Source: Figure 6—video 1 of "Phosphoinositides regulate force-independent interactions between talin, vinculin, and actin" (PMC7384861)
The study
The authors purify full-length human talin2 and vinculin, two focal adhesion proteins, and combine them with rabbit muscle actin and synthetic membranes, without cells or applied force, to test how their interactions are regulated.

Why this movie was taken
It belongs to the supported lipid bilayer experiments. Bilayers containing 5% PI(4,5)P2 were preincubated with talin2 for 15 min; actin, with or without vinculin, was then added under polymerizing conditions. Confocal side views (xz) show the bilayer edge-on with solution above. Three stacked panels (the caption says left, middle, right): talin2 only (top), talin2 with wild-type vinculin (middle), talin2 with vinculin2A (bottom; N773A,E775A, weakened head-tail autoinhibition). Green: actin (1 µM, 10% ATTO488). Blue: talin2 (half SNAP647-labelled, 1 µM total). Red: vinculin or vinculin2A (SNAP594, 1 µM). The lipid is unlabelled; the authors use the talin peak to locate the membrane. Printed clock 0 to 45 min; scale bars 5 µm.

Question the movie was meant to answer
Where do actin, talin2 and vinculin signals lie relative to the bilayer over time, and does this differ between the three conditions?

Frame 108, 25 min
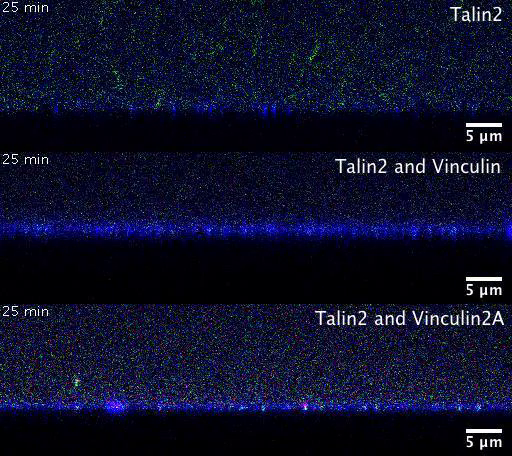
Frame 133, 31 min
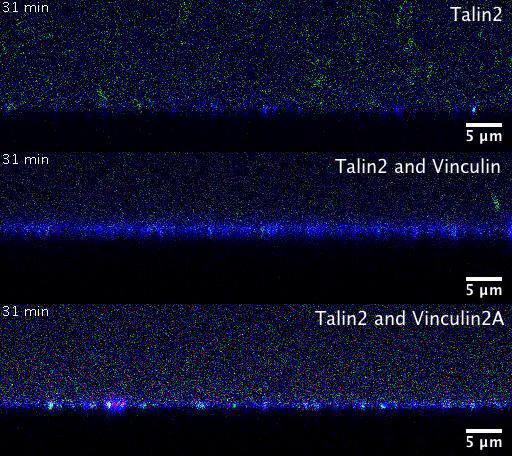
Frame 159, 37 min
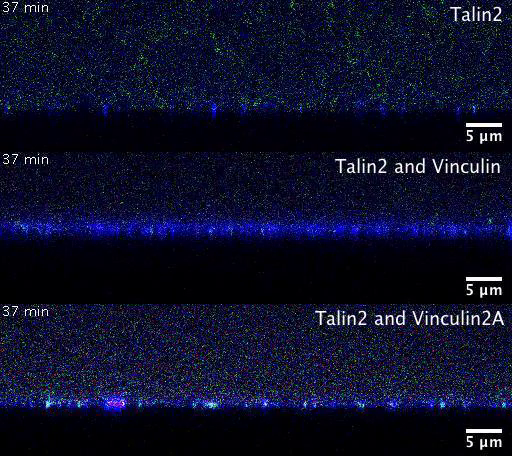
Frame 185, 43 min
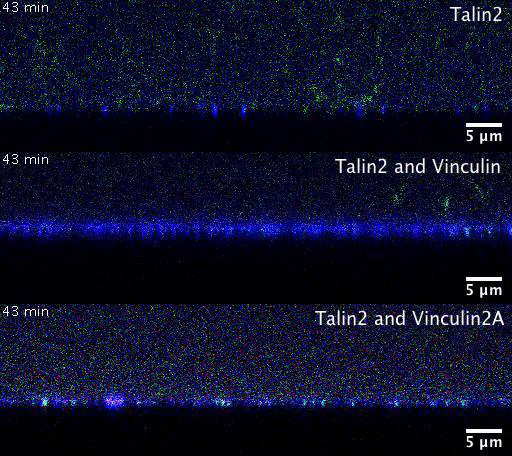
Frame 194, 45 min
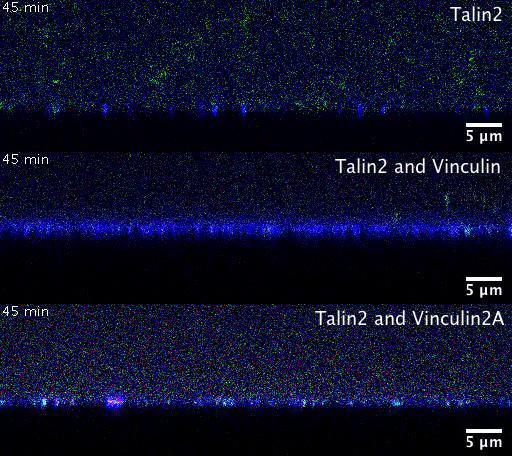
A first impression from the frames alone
Talin2 mound fills with vinculin2A after a delay but keeps actin mainly at its edge. Seen: talin2 gathers in a mound from about 20 min. Vinculin2A becomes strong there only from about 23 min and stays high to 45 min. Distinct actin appears mostly at one edge from about 28 min, brightens, falls and partly returns while the interior stays actin-poor. Known: vinculin's head binds talin, and its tail binds both actin and acidic lipid. Inference: talin2 and vinculin2A may form a multivalent or condensate-like assembly whose interior excludes filaments or has its tails occupied by lipid or partner molecules, so only the rim captures actin. A protein-coated lipid deposit is the main alternative. This is one object, and actin in front of or behind the plane is not visible.

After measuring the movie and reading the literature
Talin–vinculin patch with only patchy actin
On an artificial membrane, a single 3-micrometre patch collected talin and then vinculin but held little actin for its vinculin content; the same laboratory later described talin–vinculin clusters that do not seem to recruit actin.

The tests that would decide what this patch is, labelled lipid, FRAP and 3D time-lapse, cannot be run here, and everything below is one object in one plane. It does hold talin2 and vinculin2A with little actin for its vinculin. The claimed actin edge did not pass.

Seen. The file holds 46 one-minute images. Talin at x 106-126 is at background until 18-19 min, then reaches about twice the surrounding membrane while the patch widens from 10 to 22 px, about 3 µm, and shrinks to 17 px. Using percentiles less sensitive to saturation, talin is half-way at 20.4-20.7 min and vinculin at 22.8. At equal width, vinculin is 46-51 at 23-24 min and 84 at 45 min. But on 12 other bright tracks, vinculin trailed talin by two minutes or more in 4, with median zero; this crude control means the lag cannot be called special to the patch. The height of a 'mound' is not established.

Actin per vinculin is about four-fold lower at vinculin peaks in the patch than at 236 elsewhere (0.32 against 1.36; 4% of the latter fall below 0.5). The centre nevertheless has 1.4-1.9 times bare-membrane actin. Actin favours an edge clearly in 2 of 5 epochs: left at 31-35 min, right at 36-40, even at the end. Over the whole period the edge/centre ratio is matched by 15% of windows elsewhere.

Inferred. A talin-vinculin cluster that recruits actin poorly is slightly favoured. A lipid deposit is nearly as likely: Figure 6D shows an uncommented 2-3 µm talin/vinculin body with little actin, but its wild-type field shows a stalked balloon that looks like lipid, and the talin-only panel has a patch with low actin signal and no vinculin. Growth may be passage through the plane: squared width fits a parabola, R2 0.94. The patch does not clearly repeat in the one other movie opened.

Literature. Overlapping authors reported growing talin-vinculin clusters on 5% PI(4,5)P2 bilayers that do not seem to recruit polymerizing actin (PMC11166923). The source paper's Figure 8 already proposes talin, then vinculin, then actin. What remains is one vinculin2A example with a possible lag. I score it low.

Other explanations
1. Protein-coated lipid deposit, flattened vesicle or multilayer (about 0.4). FOR: stalked balloon shape in Figure 6D wild type; a talin-only patch with low actin signal and no vinculin present (1 of 1 measured: green 12.5 vs 23.5 at t12-15, 1st percentile of windows); a bright talin blob at 1 min. AGAINST: nothing decisive; slow vinculin binding would give the same order.

2. Pre-existing object drifting through the plane, as the cause of apparent growth (about 0.25, overlapping with cluster or deposit). FOR: squared width fits a parabola, R2 0.94, apex t=34.6; bundle traces slant. AGAINST: red at equal width is much higher late than early, so a uniform static disc fails; an uneven disc does not.

3. Clipping as the whole delay: rejected as sole cause, accepted as part.

4. Crosstalk: red is not blue bleed-through, as bright talin patches in the top panel have red 13-16, at background. Compression may affect faint centre green.

5. Active edge capture of actin (about 0.1): not shown. Only 2 of 5 epochs, whole-period ratio within chance (15%), and bundles are common (0.16 crossings per 17 px window per frame).

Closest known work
PMC11166923 (opened; Litschel, Kelley et al. 2024, overlapping authors, SLBs prepared in the same fashion). Same: talin2 with vinculin forms micron and sub-micron circular clusters on 5% PI(4,5)P2 bilayers, growing over time, partial FRAP; with polymerizing actin they become irregular and do not seem to recruit filaments. Differs: wild-type vinculin on SLBs, 100 mM NaCl buffer, clusters within 5 min, talin alone insufficient; no talin-before-vinculin lag or rim actin in the passages read. Its supplementary figures were not viewed. Left as new: only a vinculin2A example and a possible 2-min lag, n=1.
PMC7384861 (source, opened): body visible in Figure 6D, and Figure 8 proposes talin, then vinculin, then actin.
PMC9290908 (opened, keyword passages): review; clustering discussed, no such patch in those passages.
PMC9361016, PMC13507320, PMC11532549 (search results only): other phase-separated signalling clusters on bilayers, integrin complex condensates, and talin-vinculin actin assembly.

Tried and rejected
Rejected: a raised mound (red and green no thicker than at bundles; blue clipped). An interior depleted of actin in absolute terms (1.4-1.9 times bare membrane). A stable one-sided actin edge (switches sides, even by 41-45 min). Clipping as sole cause of the lag. A uniform static disc drifting through. A general red-channel jump at t=26-27 (off-patch red 27.0 to 26.0, solution 21.0 to 20.8). The lag as a demonstrated patch-specific property (4 of 12 control tracks reach 2 min or more, median 0). The right-edge talin patch in the middle panel as a wild-type test (cut by the frame, red near background).

